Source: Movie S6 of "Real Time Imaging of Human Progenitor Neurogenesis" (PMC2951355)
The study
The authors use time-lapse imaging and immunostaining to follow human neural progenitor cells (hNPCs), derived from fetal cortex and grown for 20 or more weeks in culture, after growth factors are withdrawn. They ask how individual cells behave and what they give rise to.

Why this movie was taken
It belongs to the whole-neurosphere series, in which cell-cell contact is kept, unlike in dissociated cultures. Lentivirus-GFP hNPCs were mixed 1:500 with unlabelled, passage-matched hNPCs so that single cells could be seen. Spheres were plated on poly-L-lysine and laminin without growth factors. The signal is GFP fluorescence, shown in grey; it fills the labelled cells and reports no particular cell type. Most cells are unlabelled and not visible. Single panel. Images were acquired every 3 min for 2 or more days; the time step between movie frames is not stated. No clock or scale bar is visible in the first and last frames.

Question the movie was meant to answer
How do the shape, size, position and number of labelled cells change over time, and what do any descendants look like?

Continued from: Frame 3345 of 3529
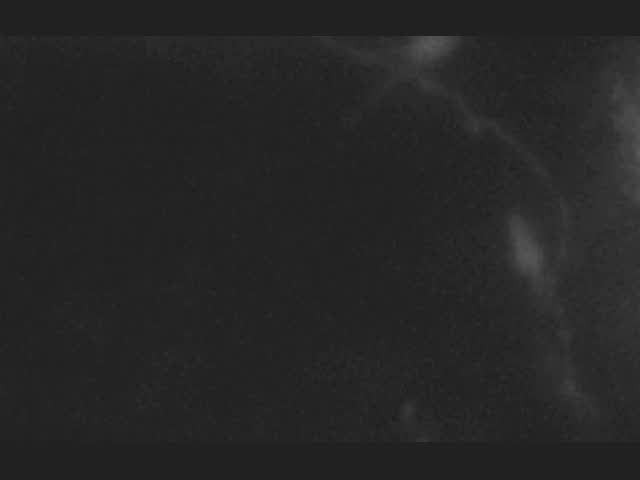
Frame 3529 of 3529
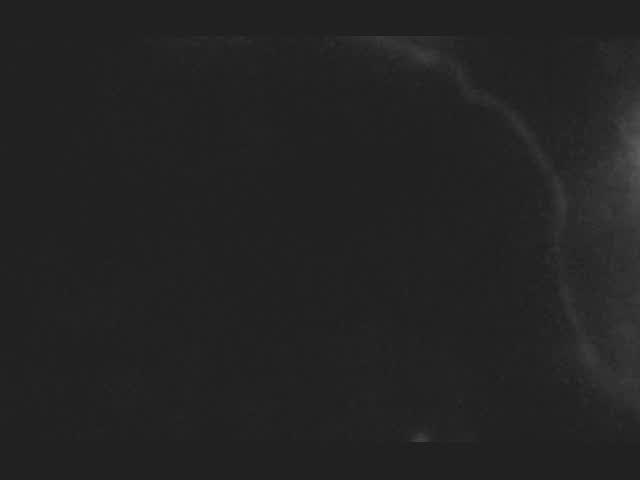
The lower daughter reverses polarity and migrates back the way it came. Its soma first advances slightly and rounds, then tilts and sends a new process from its former rear. This first attempt collapses and the cell becomes compact and angular, before a second process grows from the same side, ending in a small, growth-cone-like swelling, and lengthens until it appears to meet the winding fibre. The soma follows slowly, then much faster, and can be followed up to the fibre near the upper edge, where it leaves beside its sister's last position. Probably the centrosome and microtubules reoriented so that the new process could pull the nucleus.

As the cell turns, two strands ahead of it become one: the daughter withdraws its old leading process, while the winding fibre stays continuous to its own tip. That fibre is therefore most likely a neurite from an unseen cell. Its tip wavers and reaches only slightly farther.

The departed cell's trailing tip is almost gone over the lower edge, consistent with resumed retraction. No division is visible, and the descendants' fates remain unproven by GFP alone.

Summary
Human neural progenitors in an intact sphere combine division with migration. Each cell extends processes, favours one, and draws its soma along it, probably using dynein and actomyosin, which are not visible here. Times are movie frames, because their real spacing is not stated. At frame 1, the few labelled cells were compact or blurred by depth. Two progenitors divided between frames 337 and 465, so growth-factor withdrawal had not stopped cycling. Their daughters separated and soon differed in shape and movement (465–665). The brightest cell contorted, shed a small body, rounded and vanished, probably dying (665–1049). The authors' "multipolar daughter" then alternated between branched and spindle forms, often changing direction (1001–2745). A neighbour withdrew one of two leading branches, then followed the other and left in repeated two-step translocations (1497–2745). The multipolar daughter later divided into two cells that the authors label neuroblasts (2745–3193). One of them moved down, then reversed and left upward (3193–3529). A long fibre with its own growth-cone-like tip, probably a neurite of an unseen cell, grew past them and remained.

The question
The movie answers partly. Shape is clearest: cells switch among multipolar, bipolar and round mitotic forms (frames 1001, 1497, 2297, 3193). Apparent size changes little beyond rounding and swelling, and focus and saturation limit comparison. Position changes through winding, stepwise migration (665, 1801, 2297, 2745). Number rises through three visible divisions (two by 465, one by 3193) and probably falls by one death (1049), but cells crossing the edges or focal plane prevent a reliable count or complete lineage. Descendants look alike at birth, then become compact, bipolar or multipolar, with neuron-like processes. The authors' labels trace a multipolar cell, its multipolar daughter and two neuroblasts. The last two look bipolar and migrate, which fits, but GFP cannot show whether any cell is a neuron, glial cell or progenitor.

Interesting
1. The multipolar daughter made neuron-like soma movements (1497, 2297), then divided (3193), so such migration need not mean cell-cycle exit. I am fairly confident, if its identity holds across defocus. A FUCCI reporter with nuclear and DCX labels, followed by fate staining, would test this.

2. The neighbour's trailing tip stayed at the winding fibre while its soma paused, then released as the soma jumped (2089–2297). It could be a temporary adhesion under tension, but overlap in depth is equally possible, so confidence is low. Confocal imaging with two-colour labelling, then laser-cutting the fibre or blocking adhesion, would test it.

3. The neighbour's soma moved only after one of two leading branches had drawn back (1497–1801), as if losing a branch set its direction. Migrating interneurons steer by remodelling branches in this way (PMC7642122). Confidence is moderate, because the branches were blurred and their join to the soma was unclear at first. Laser-removing one branch, with a centrosome label, would show whether the survivor dictates the route.

